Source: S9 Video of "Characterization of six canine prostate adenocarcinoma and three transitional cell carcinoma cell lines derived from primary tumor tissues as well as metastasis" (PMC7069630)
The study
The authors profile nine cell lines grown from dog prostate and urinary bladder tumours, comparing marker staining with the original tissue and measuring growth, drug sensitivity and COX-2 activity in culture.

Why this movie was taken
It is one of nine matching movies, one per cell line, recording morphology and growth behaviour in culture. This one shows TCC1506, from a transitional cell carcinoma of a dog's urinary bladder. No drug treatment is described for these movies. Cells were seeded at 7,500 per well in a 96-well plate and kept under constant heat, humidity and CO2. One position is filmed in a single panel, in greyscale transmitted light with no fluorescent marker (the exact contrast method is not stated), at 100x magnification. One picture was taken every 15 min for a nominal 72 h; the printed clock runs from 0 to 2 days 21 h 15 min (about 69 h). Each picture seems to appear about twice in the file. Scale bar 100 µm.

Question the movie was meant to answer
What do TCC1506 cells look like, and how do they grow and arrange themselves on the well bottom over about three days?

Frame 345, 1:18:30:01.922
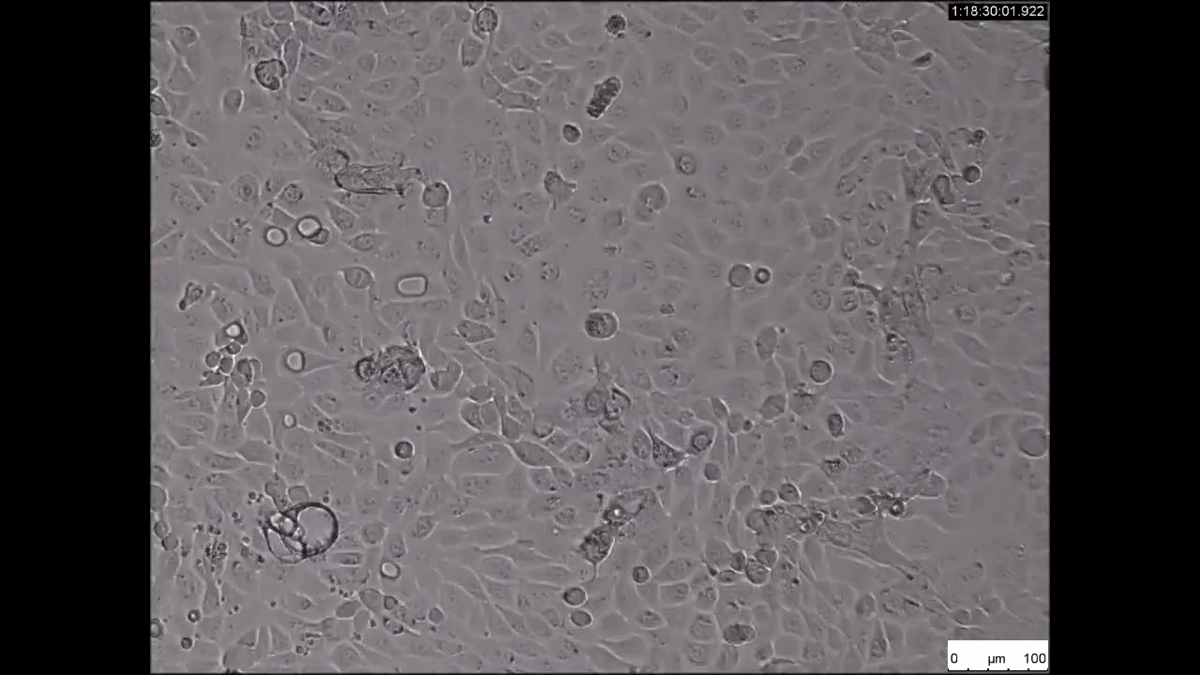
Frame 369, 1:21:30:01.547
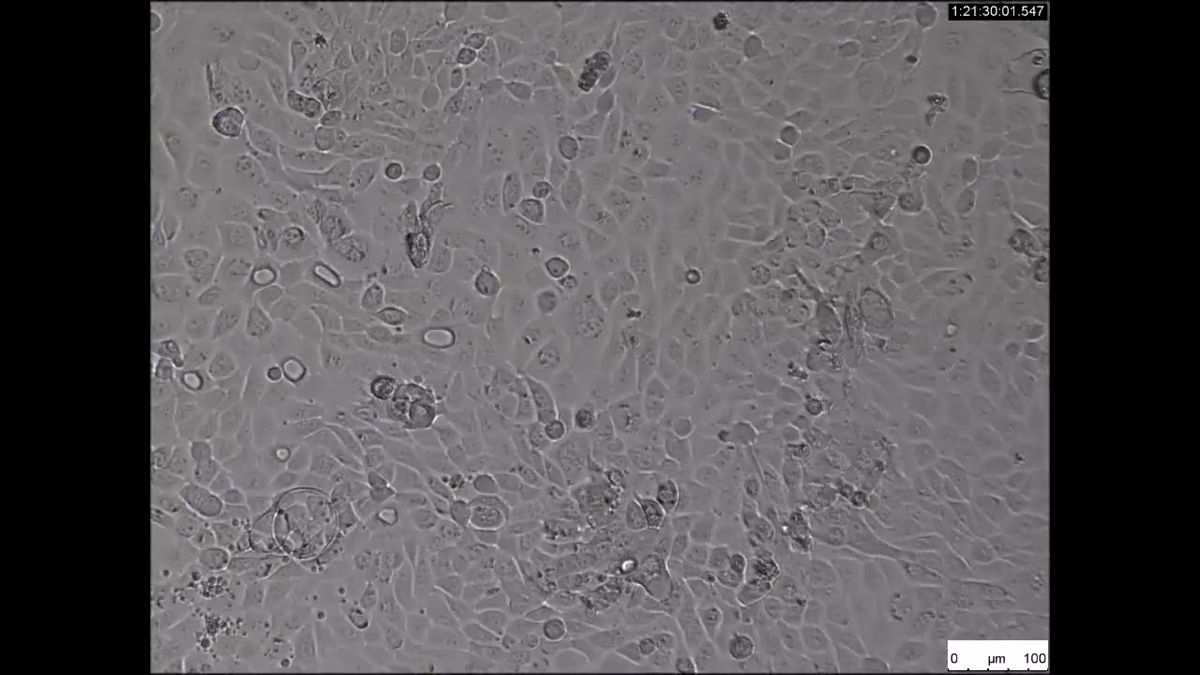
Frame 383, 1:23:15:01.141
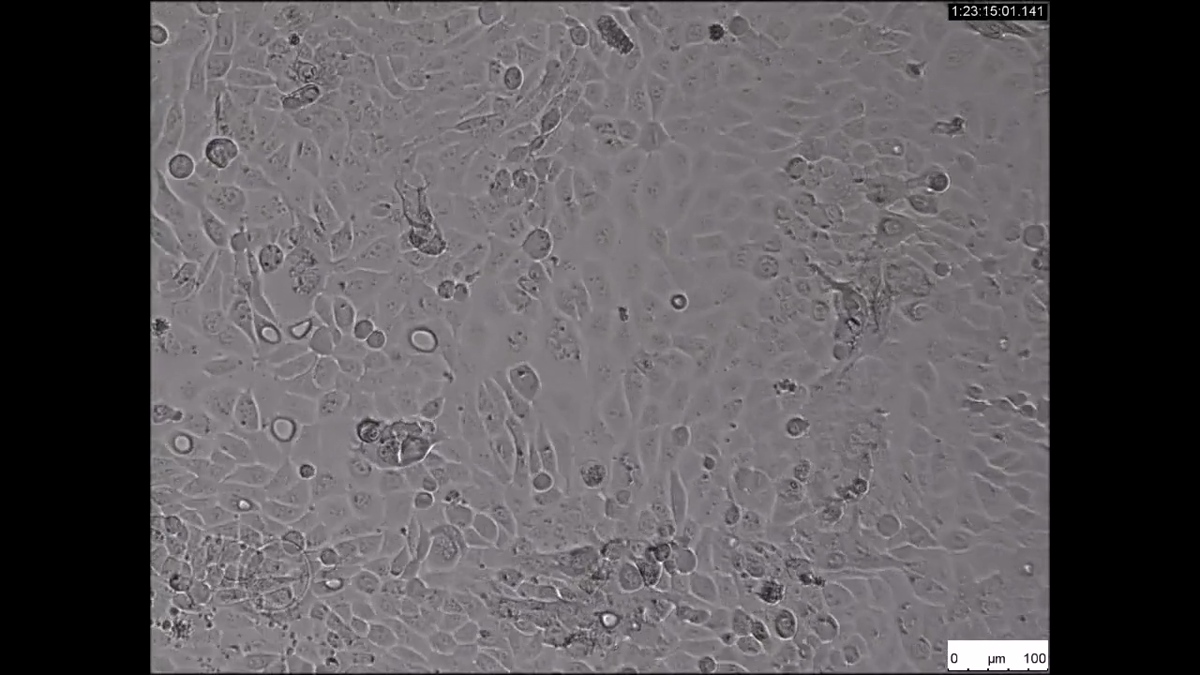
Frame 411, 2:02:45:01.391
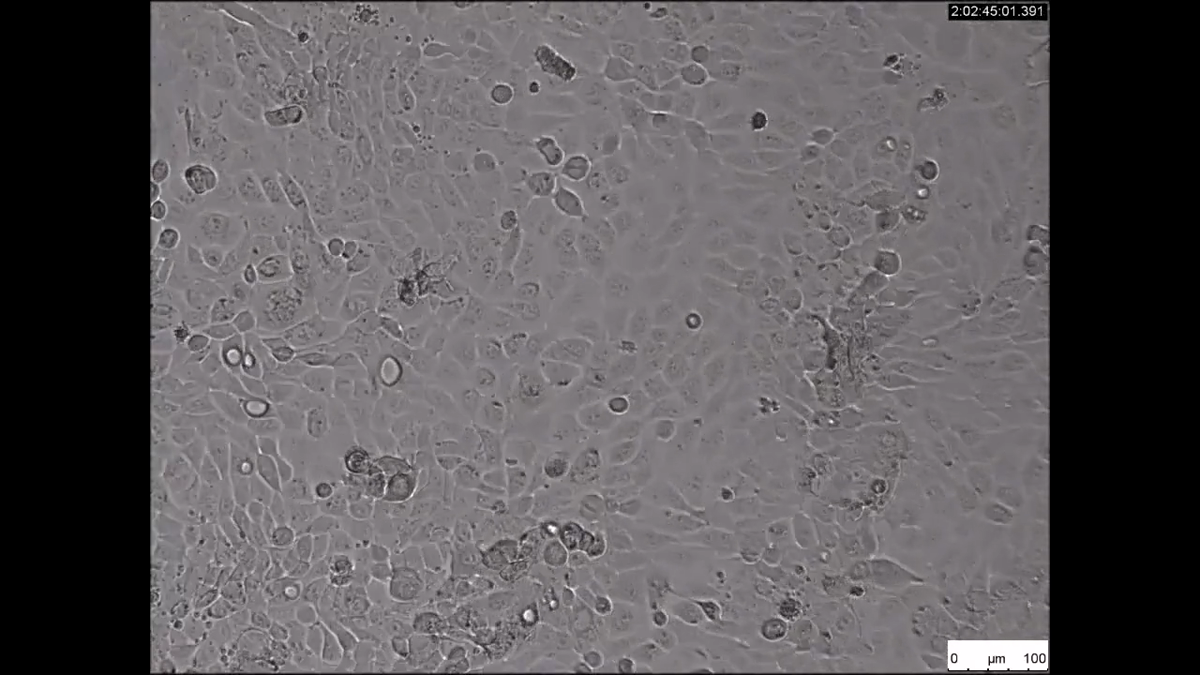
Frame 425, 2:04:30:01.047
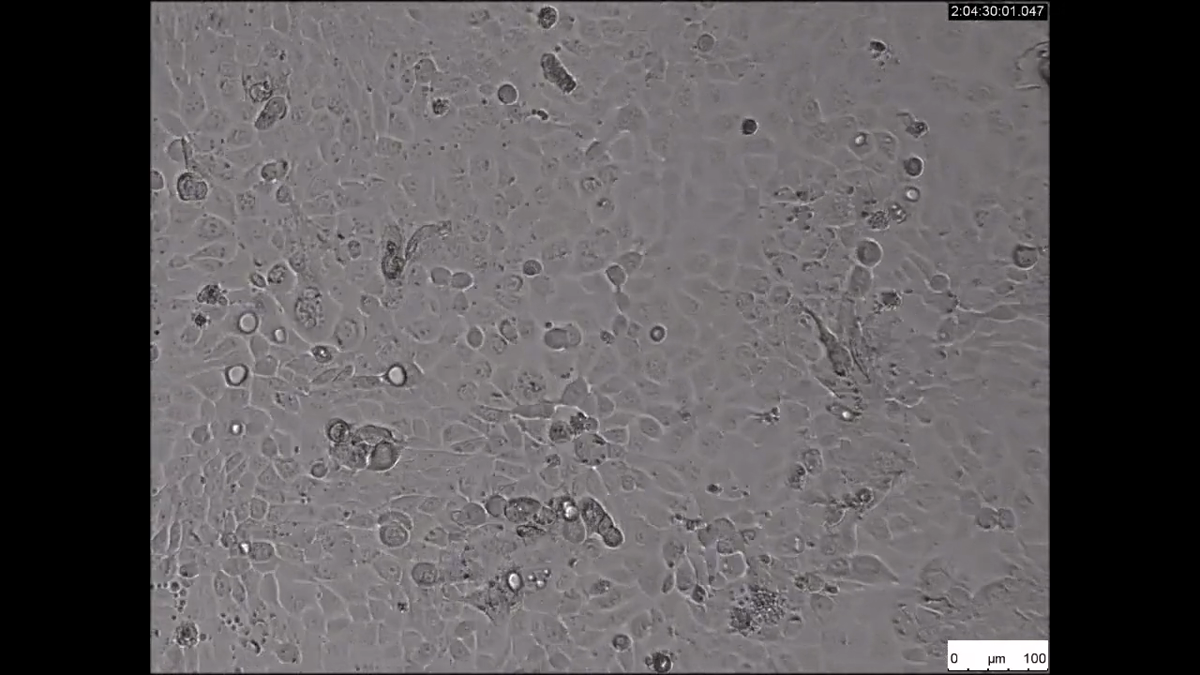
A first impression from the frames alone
The closed sheet stretches about twofold along one axis in about 10 h, then partly recoils. Frames: two long-lived landmarks, the ridged clump and the oval group, drift together until about 39 h. They then separate in opposite directions: the clump goes toward the top and the oval group toward the bottom. Read from the contact sheets, their vertical spacing roughly doubles between 39.25 and 49.25 h, then falls back to about one and a half times its starting value by 69 h. Opposite motion excludes a simple stage shift. At peak spacing, cells beside the oval group are parallel spindles aligned with the separation, and these later give way to polygons. Inference: part of a crowded sheet was extended, perhaps pulled by contractile clumps below or pushed by dividing cells, then relaxed. The notes record spindles and cleft opening separately but not this tissue-scale strain.

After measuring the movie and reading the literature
Crowded tumour-cell sheet stretches, then springs partly back
In one filmed patch of a nearly closed layer of dog bladder-tumour cells, the sheet lengthened about 1.6-fold in one direction over ten hours, shrank partly back within about four hours, and then stayed near 1.3-fold; similar but less reliable signals occur in two other lines.

What is missing comes first. Nothing in this movie measures force, so neither the cause of the stretch nor the elastic nature of its reversal can be tested. It is one patch, one event and one movie of this line.

Within that limit the stretch is real. The ridged clump and the oval group move apart from 215 to 441 px vertically between 39.25 and 49.25 h, then come back to 321 px. They are also far apart sideways, so true distance grows only 1.45-fold. The sheet follows 2 of 3 landmarks; the clump itself slid by up to about 40 px. Followed by its own texture, the patch between them lengthened 1.64-fold vertically and narrowed to 0.84, with 14 degrees of rotation. A repeat on 30-minute picture pairs gives 1.68, and the method recovers an artificial 2% stretch. Four hours after the peak the patch is at 1.38-1.43, and from 59 h at 1.24-1.31 with its starting area. The lower left of the field turns from moving down to moving up while the top hardly moves, which a stage shift cannot do.

The event is patchy. All four quadrants stretched, but three recoil clearly and one barely. Cells beside the oval group are vertical spindles at the peak and cells below it lie horizontally later; the texture measure agrees there, but it is weak between the landmarks and fluctuates by up to about 0.1 without stretch.

It is also not distinctive. In this movie 23 of 62 boxes stretch at least 1.3-fold in ten hours and 4 of 62 then lose at least a tenth. The same rule is met by 4 of 68 boxes in TCC0840 and 3 of 49 in Adcarc1508, on poorer tracking. Adcarc0846 stretched less, 1.42 at most in the windows sampled.

The simplest reading is collective flow in a crowded, coupled sheet that advances and then reverses. Material below the patch shortened vertically but mostly widened, so a contracting clump is possible and not shown. Area gained was lost within hours, which speaks against growth as the main driver; divisions were not counted.

The paper says only that TCC1506 forms a cobblestone monolayer. The nearest paper opened, PMC6235569, reports spontaneous reversing movement in MDCK monolayers. What is left as new is a measured example in a canine bladder carcinoma line: a modest new case of a known behaviour.

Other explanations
Probabilities for specific causes are guesses and may overlap with collective flow. 
(1) Pulled by contractile clumps below, about 15%. For: boxes just below/left of the oval group shorten vertically (0.37-0.53) and clumps gather there. Against: those boxes mostly keep area (0.97, 0.97, 1.30), so they widen rather than contract, and the clumps travel back with the sheet. Test needed and not possible here: traction force or myosin block.
(2) Pushed by division or growth, about 10%. For: patch area reaches 1.38x. Against: area is 1.09x two hours later. Divisions were not counted.
(3) Landmarks sliding over a still sheet, about 3% as a whole explanation; tracers follow 2 of 3 landmarks, the clump slid.
(4) Stage drift, focus, frame order: under 3%. Strain is independent of shift; motion is smooth; pictures are duplicated only. No substrate-fixed mark was found.
(5) Rotation or simple shear only: unlikely, 14 deg rotation with 1.64x principal stretch.
(6) Lifting into a dome then settling: about 10% contribution, suggested only by the temporary area rise; untestable in one plane.

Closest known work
Nearest opened: PMC6235569 (passages read). MDCK monolayers show spontaneous collective in/out movement without shear (about 9 um/h) and after imposed shear (about 30 um/h), damped, dependent on actomyosin and E-cadherin adhesion. Same: reversing displacement of a confluent epithelium, similar speed scale. Differs: suspended-plank device, repeated oscillation, and no matching change in cell shape. Left as new: one measured spontaneous event of about 1.6x in a canine urothelial carcinoma line with local cell elongation.
PMC7075903 (passages read): displacement correlations over ten or more cells from motility plus elastic modes; same class of motion, no single stretch/recoil event in the passages read.
PMC6131553, PMC9371707 (abstracts only): collective sheet displacement in keratinocytes after serum; different trigger.
PMC4082678, PMC8430554 (abstracts only): canine TCC lines; no sheet mechanics in the abstracts.

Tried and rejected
Whole-frame correlation as stage shift: low, dominated by tissue flow, not used. Substrate-fixed marks: none found. Two-fold stretch of the tissue as a whole: rejected, 2x is the vertical landmark gap; only the bottom-right quadrant reaches 1.96x. Absence in other lines, as first drafted: rejected after the box count. Uniform recoil: rejected, top-right quadrant barely recoils. A tear at 49.5 h: none seen. First velocimetry run timed out. Not run: division count, single-cell aspect ratios, landmark checks in the other movies, recoil count in Adcarc0846.

